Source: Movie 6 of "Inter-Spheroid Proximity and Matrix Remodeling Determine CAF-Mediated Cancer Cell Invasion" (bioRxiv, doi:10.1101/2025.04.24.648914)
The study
The authors embed spheroids of human 19TT breast CAFs and MCF7 luminal breast cancer cells, separately or together, in 3D collagen-I gels and film the cells and the matrix over one to two days, with or without an inhibitor of matrix metalloproteinases (MMPs, enzymes that can cut collagen).

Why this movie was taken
It is the drug-treated case for a CAF spheroid alone, in 3 mg/ml collagen with the broad-spectrum MMP inhibitor Batimastat (BB-94, 30 µM); Movie 7 is the vehicle control. The treatment comes from the movie list; no label in the frames confirms it. White: 19TT nuclei (H2B-GFP). Green: collagen fibres by confocal reflection. Single merged panel; whether it is one plane or a projection is not stated. Clock printed, 0 to 24 h, 13 frames, 2 h apart; 0 h is just after the collagen gelled. Scale bar unlabelled, about 100 µm if the full 849 µm field is shown.

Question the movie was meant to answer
With MMPs inhibited, what do the CAFs and the surrounding collagen do over 24 h, and where?

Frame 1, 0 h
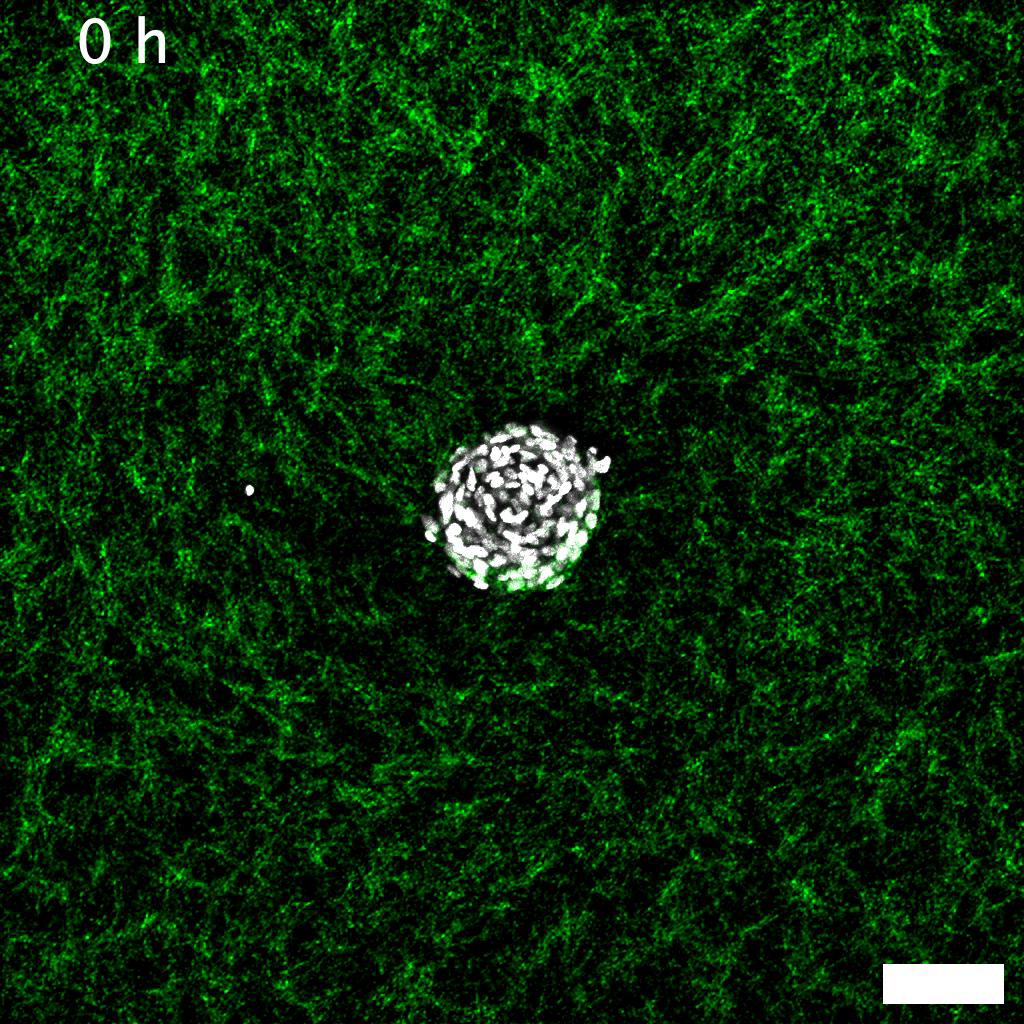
Breast CAFs are contractile, matrix-remodelling fibroblasts, and here a compact ball of them, roughly 140 µm across, sits in a freshly gelled collagen-I network. In 3D collagen generally, such cells grip fibrils through integrins, pull with actomyosin, and move outward along the fibres. Where pores are too tight for the nucleus, they can cut collagen with MMPs, notably membrane-bound MT1-MMP, or force the fibres apart. Batimastat should block the cutting while leaving adhesion and contractility largely intact, so the experiment asks how much pulling and invasion survive without proteolysis.

At 0 h the CAFs have not invaded. Their H2B-GFP nuclei are densely packed, those at the rim lying mostly along the surface as in a cohesive spheroid, with only a few protruding. The lone, small nucleus well away from the spheroid probably belongs to a cell shed during embedding, since it could hardly have migrated that far already. The collagen forms a fine mesh with local patches of alignment but no radial tracts. A thin bright crescent hugs only the lower margin; it may be collagen already held against those cells, or extra reflection from the cells, so it is weak evidence of pulling. The matrix next to the spheroid gives only about half the signal of the distant gel, too early to read as digestion; uneven gelling, or fibres poorly oriented for reflection, could explain it. Cell bodies and protrusions are unlabelled, so early gripping would be invisible.

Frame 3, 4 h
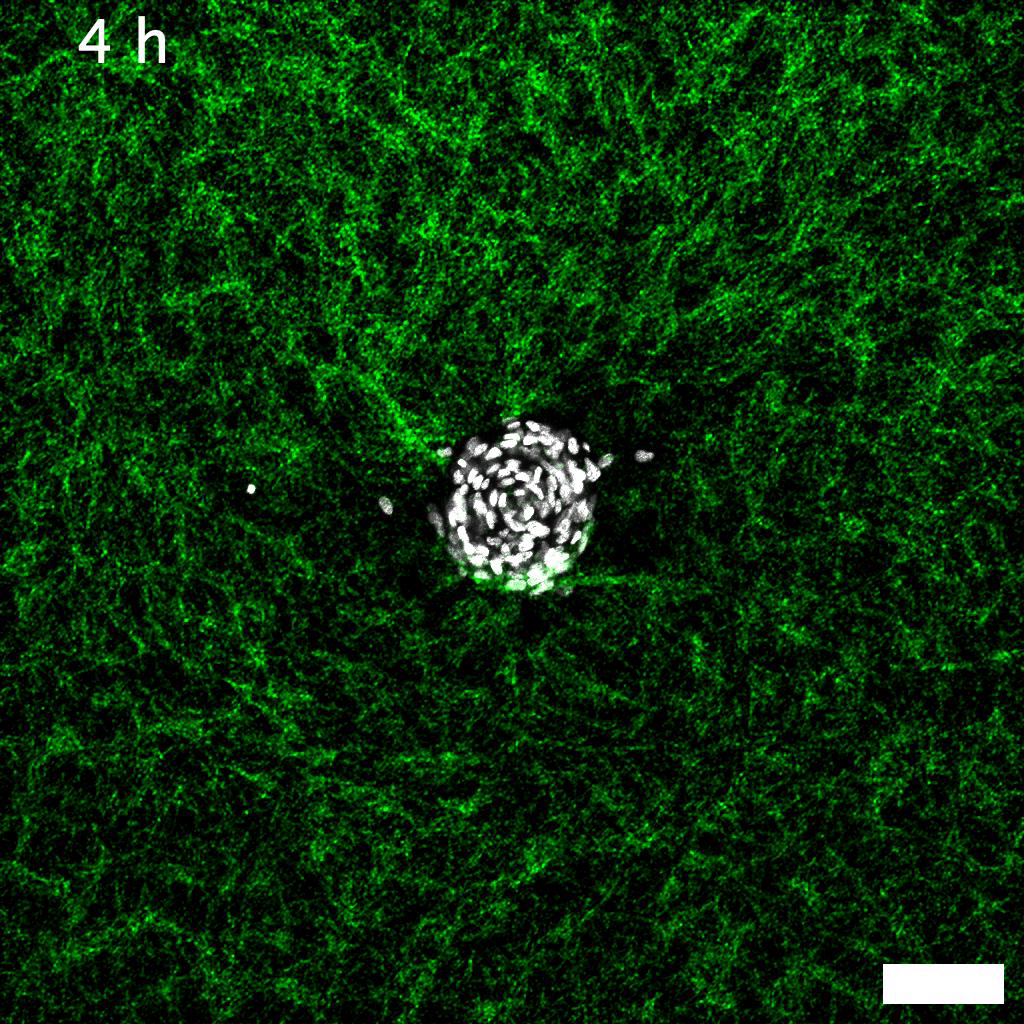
The CAFs have begun to pull on the collagen, and the first nuclei leave the spheroid only after that pull becomes visible. By 2 h a dense fibre tract points at one flank; by 4 h it reaches the rim, where a nucleus now protrudes at its base. A second straight bundle, a short stub at the lower margin at 2 h, has lengthened nearly tangentially from the opposite side, and fibres start to converge on the top. Probably, unlabelled protrusions grip fibrils through integrins and actomyosin reels them in, a process that needs no collagen cutting. The tracts are few, so traction is still local.

Two nuclei now lie about 40 µm from the rim, in sparse-looking matrix on opposite sides. Each lies outward of a small group of nuclei that already protruded from the rim at 2 h, so both probably came from these groups, moving roughly 15-20 µm/h. If Batimastat is active, these cells probably squeezed through existing gaps or pushed fibres apart. Neither follows a visible tract, so the first escapes and the strongest pulling are in different places. The small, distant nucleus has barely moved, consistent with a shed, inactive cell.

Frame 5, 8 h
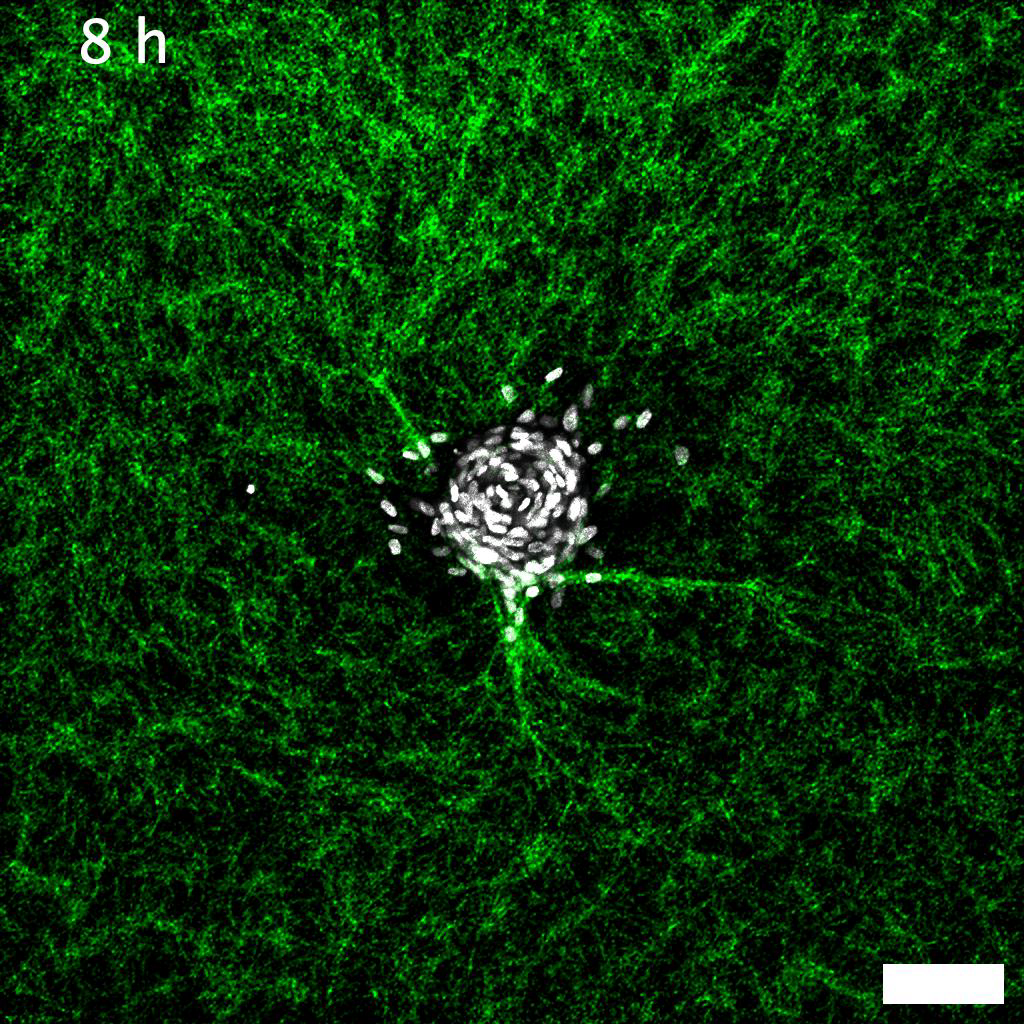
The CAFs now combine strong pulling with escape from the spheroid, so under presumed MMP inhibition neither has been stopped. At the lower pole a straight collagen bundle forms by 6 h while nuclei are still at the rim. By 8 h it is dense, fans into root-like branches over 100 µm out, and carries several nuclei in file along its base. Probably, unlabelled protrusions gathered and aligned the fibrils first, and the cell bodies then followed this track. The tangential bundle has also strengthened, but only one nucleus sits at its base.

About twenty nuclei are now outside, many at the upper and left sides without a visible tract, so dense bundles are not the only exit. The early leaders have made little net advance while others caught up, most stopping within 60 µm; nuclear confinement or tethering could explain this. The dark matrix around them may reflect fibres pulled aside or tilted out of reflection, and is not proof of digestion.

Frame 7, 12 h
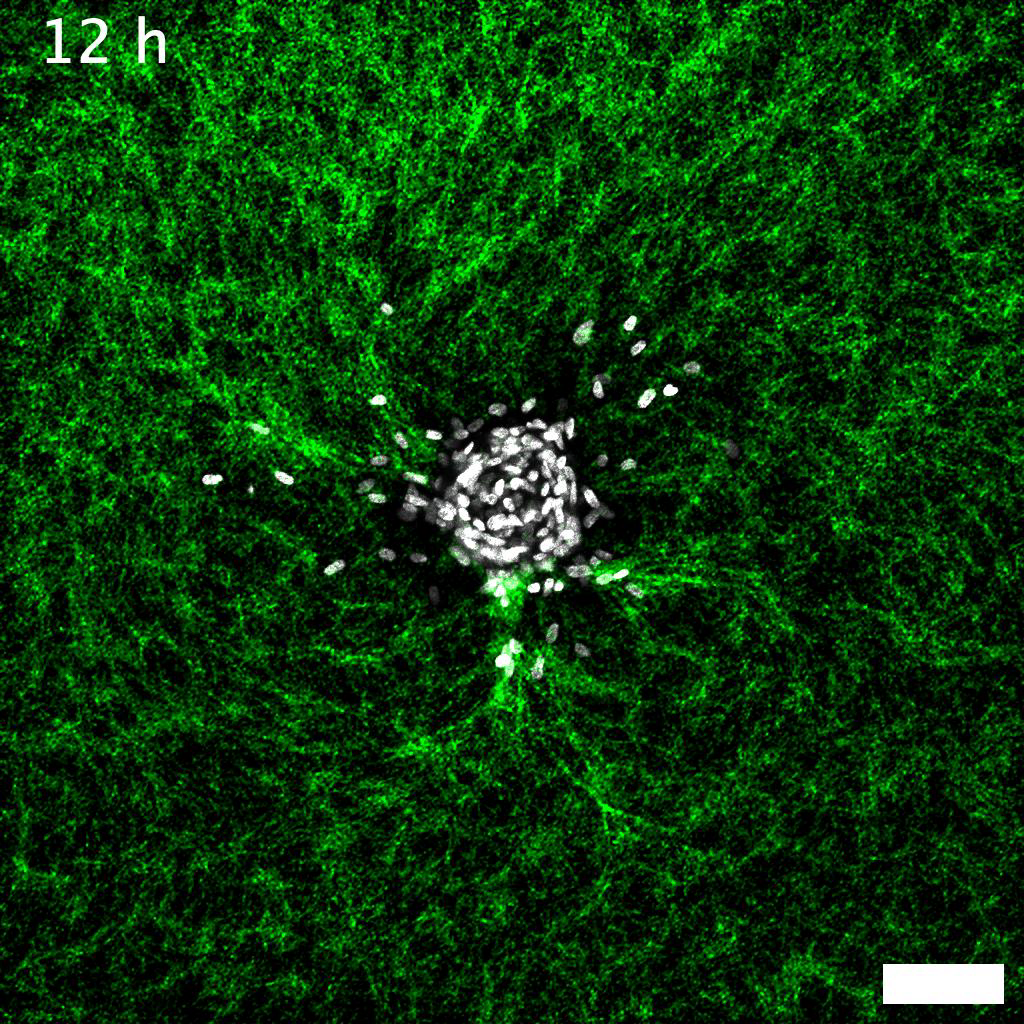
The CAFs have moved from crowding at the rim to dispersing as individuals, so the earlier stall near 60 µm was temporary. Roughly forty nuclei are outside by 12 h. On the left, a leader has advanced at about 30 µm/h since 8 h, if nuclei are matched correctly, and is now about 180 µm from the rim. It has passed the shed cell, which has not moved, so this is migration rather than drift. The shed cell's nucleus, already small, shrank abruptly to about half its area between 8 and 10 h and has dimmed, while neighbouring nuclei kept their size; it is probably dying, though slipping out of focus is possible. Nearby, a collagen band formed by 10 h and holds a nucleus, suggesting that escaped cells pull fibres themselves.

In the lower tract, the leading nuclei advance only about 5 µm/h. The fan's focus has shifted outward with them, as if these cells had become a new traction centre. The tangential bundle has splayed and the upper-left tract has faded, perhaps through changing tension or fibres leaving the plane.

If Batimastat is active, pores or fibre displacement evidently suffice for fast passage; whether inhibition slows it needs the vehicle control.

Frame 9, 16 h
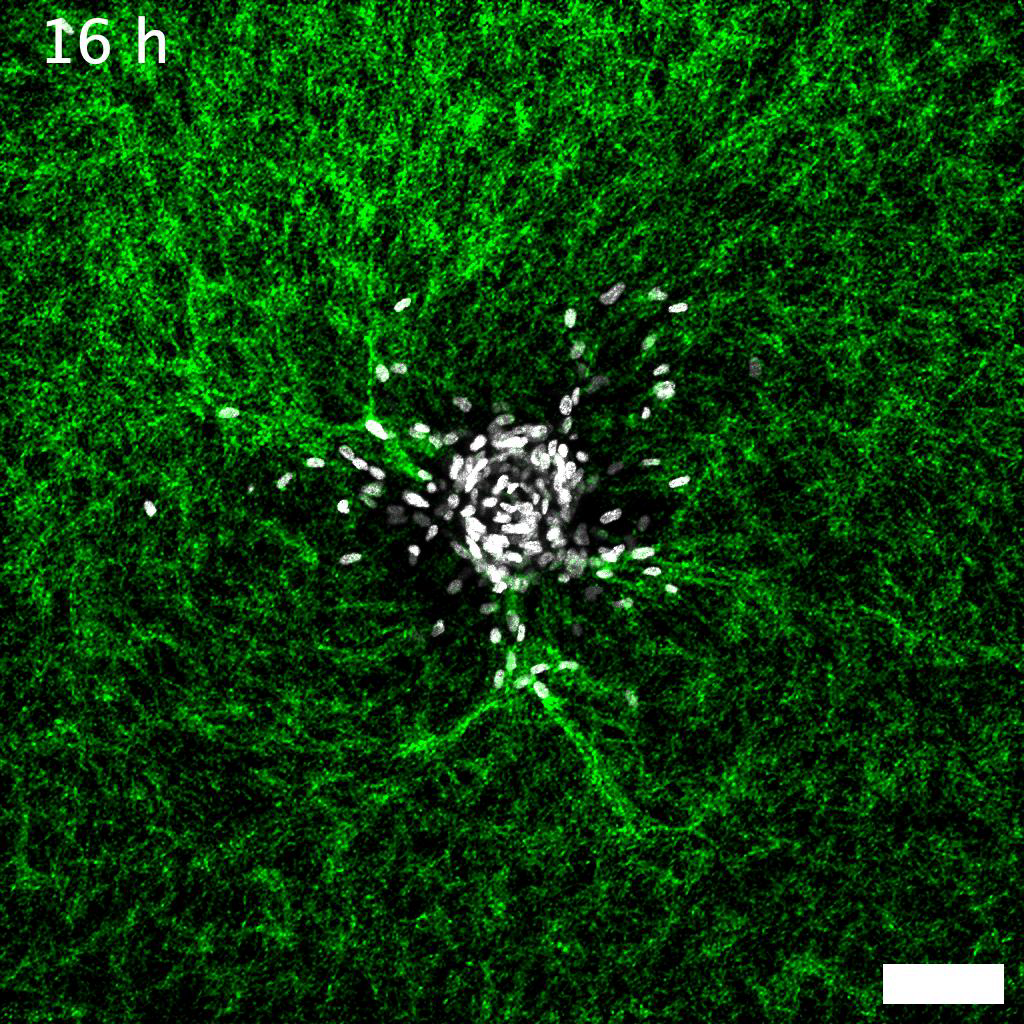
Escaped CAFs now act as separate traction centres, strengthening the earlier suspicion that pulling is not confined to the spheroid. At the upper left, around 70 µm from the rim, fibres from above, from the left and from the spheroid converge on a single nucleus by 16 h. At the lower fork, several nuclei gather where two collagen branches have become straighter and denser, while the collagen at the spheroid's base has thinned. Probably, protrusions reel in fibrils ahead of these nuclei, shifting the anchorage outward.

Strong pulling and fast travel do not coincide: nuclei at the fork still gain only about 5 µm/h, whereas the left leader, with no visible bundle, averaged 14 µm/h but slowed after 14 h. The cell behind it is stationary. Roughly sixty nuclei are now outside, including a new file at the upper right whose front nuclei stalled after 14 h. If MMPs are blocked, fibre rearrangement continues without them; the wider dark zone still does not prove digestion.

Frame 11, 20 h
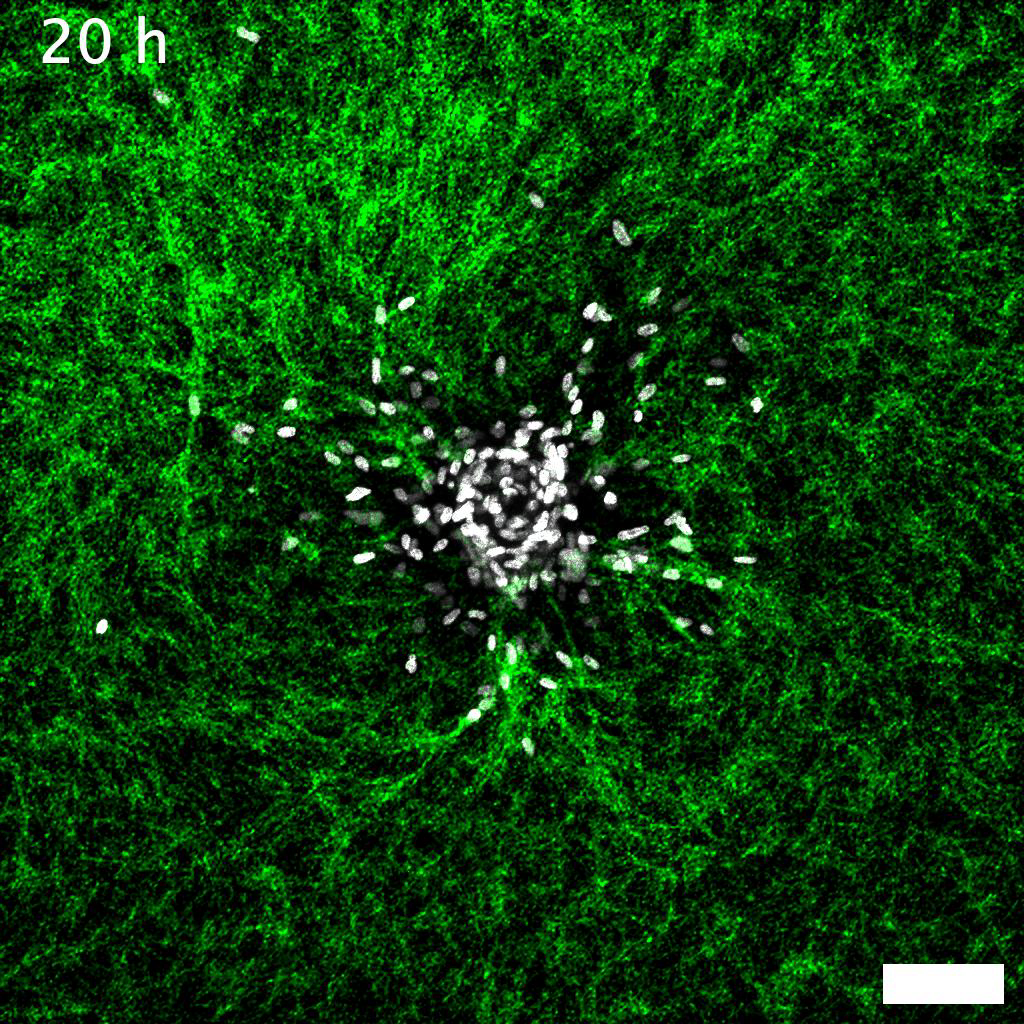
The CAFs' traction sites prove temporary: cells pull, let go and move on. The upper-left hub comes apart by 18 h, when the lower part of its vertical fibre slackens as its nucleus shifts outward. The upper part persists, and by 20 h two nuclei lie lengthwise on it, so the tract outlasts the hub and serves as a track. At the lower fork, the right branch loosens into a diffuse fan while nuclei file into the left branch. Probably, adhesions release and stored tension relaxes, although fibres may also have tilted out of reflection.

Farther left, a nucleus reaches a vertical collagen tract by 18 h, then nearly stops. The tract already runs both above and below it; by 20 h it is straighter and the nucleus lies along it, suggesting that the cell pulls at both ends.

The stalls were pauses. The left leader resumes at about 26 µm/h but turns sideways, and the upper-right front advances again at roughly 15-25 µm/h. This suggests intermittent invasion, without showing that MMPs are dispensable. The spheroid surface also loosens: its rim nuclei, until now mostly aligned along the surface, point in mixed directions by 18-20 h as cells stream out. Of two nuclei far at the upper left, at least one had already come in from the field edge, partly hidden by the clock, and moves toward the spheroid at about 30 µm/h. It therefore belongs to another source and should not be counted as invasion from this spheroid.

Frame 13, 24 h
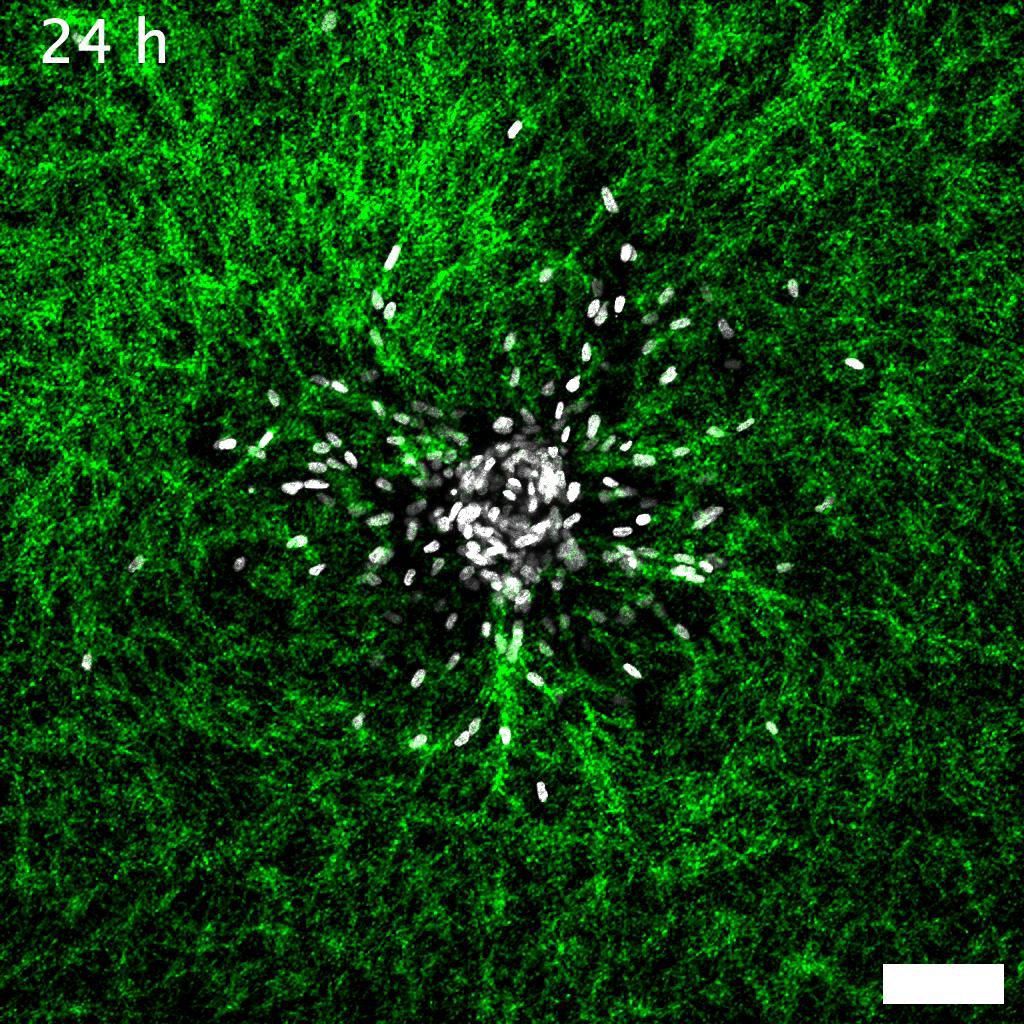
By 24 h the CAFs have dispersed in all directions, more than a hundred nuclei now lying outside, and the core that remains is smaller and looser. They keep dismantling and rebuilding collagen tracts. The far-left vertical tract fades by 22 h as its nucleus shifts down along it, and is largely gone by 24 h. At the lower fork, the left branch fades while its nuclei spread outward, whereas the central stem straightens and the right branch becomes dense again. This supports reversible tension, although fibres leaving the plane could contribute.

On the right, clustered nuclei hardly advance while a brighter tract forms ahead of them, suggesting that unlabelled protrusions are pulling in fibres. The top leader instead travels at roughly 15-20 µm/h to about 250 µm from the rim. The far-left leader slows to 7-9 µm/h but remains the farthest traceable invader, about 310 µm out. The shrunken shed nucleus stays put, arguing against bulk drift.

If Batimastat remained active, MMP activity was not required for substantial pulling or dispersal. Only the vehicle control can show whether inhibition reduced them or limited clearing of the dark inner zone.

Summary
CAFs invade collagen by coupling adhesion and actomyosin contraction to movement through a fibrous mesh; here only nuclei and fibres are visible, so force is inferred from fibre alignment. At 0 h the CAFs form a cohesive spheroid in collagen without radial tracts. By 2-4 h local tracts reach the rim and the first nuclei lie outside. By 8 h a dense bundle fans out from the lower pole, with nuclei in file at its base, while other CAFs leave where no tract is visible. From 12 h the CAFs disperse singly, with a left leader about 180 µm out, and traction centres probably arise around escaped cells. At 16-24 h tracts fade, shift and re-form while invasion proceeds in bursts and pauses. By 24 h more than a hundred nuclei lie outside in all directions, the farthest traceable one about 310 µm from the rim, around a smaller, looser core whose centre has hardly moved. The collagen near the core was already dim at 0 h and stays so while the distant gel brightens about 1.6-fold, so it darkens relative to its surroundings without a clear loss of signal.

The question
The movie answers this partly. It clearly shows what happens: CAFs align collagen locally at the rim (4-8 h, strongest at the lower pole), then around or ahead of escaped nuclei (12-24 h), and they disperse in all directions by 24 h. If Batimastat was present and effective, substantial pulling and invasion did not require the MMP activity it blocks. The frames confirm neither treatment nor inhibition, and residual activity or other proteases remain possible.

The vehicle control (Movie 7) behaves differently in one respect. From about 14 h a sharply bounded void, nearly free of visible fibres, opens beside the spheroid and reaches about three times its initial area, and the core shifts by more than one spheroid diameter. An untreated CAF spheroid (Movie 4) also opens voids and shifts, less strongly. Here the dark patches stay scattered, none larger than the spheroid, and nuclei leave in comparable or greater numbers. This fits MMP activity being needed to clear collagen more than to pull it or escape, but with one spheroid per movie and different starting matrices it is suggestive only. Voids can also arise by tearing or displacement, and reflection cannot separate digestion from fibre tilt.

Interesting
First, strong collagen alignment and fast travel seem to separate: nuclei in the lower tract gain about 5 µm/h at 8-16 h, whereas the left leader reaches about 30 µm/h without a visible bundle. Anchored pulling cells and mobile cells may be different states. Confidence is moderate, as few nuclei were tracked; 3D tracking with traction microscopy and an actin label would test it.

Second, tracts fade and return, notably the right branch of the lower fork (16-24 h), while the far-left tract forms and disappears (18-24 h). This suggests elastic, tension-dependent alignment rather than permanent remodelling. Confidence is low to moderate because fibres may leave the plane; z-stacks with labelled collagen, plus acute myosin inhibition or laser cutting, would distinguish these.

Third, rim nuclei stay aligned along the surface until about 12-14 h, then lose much of that order by 18-20 h as cells stream out. Departing cells may release a contractile outer layer, or the streaming cells may simply add outward-pointing nuclei. The rim also loses order in the control, so this is probably not a drug effect. Confidence is low; imaging actin, phosphomyosin and cell-cell junctions while tracking the core would test it.

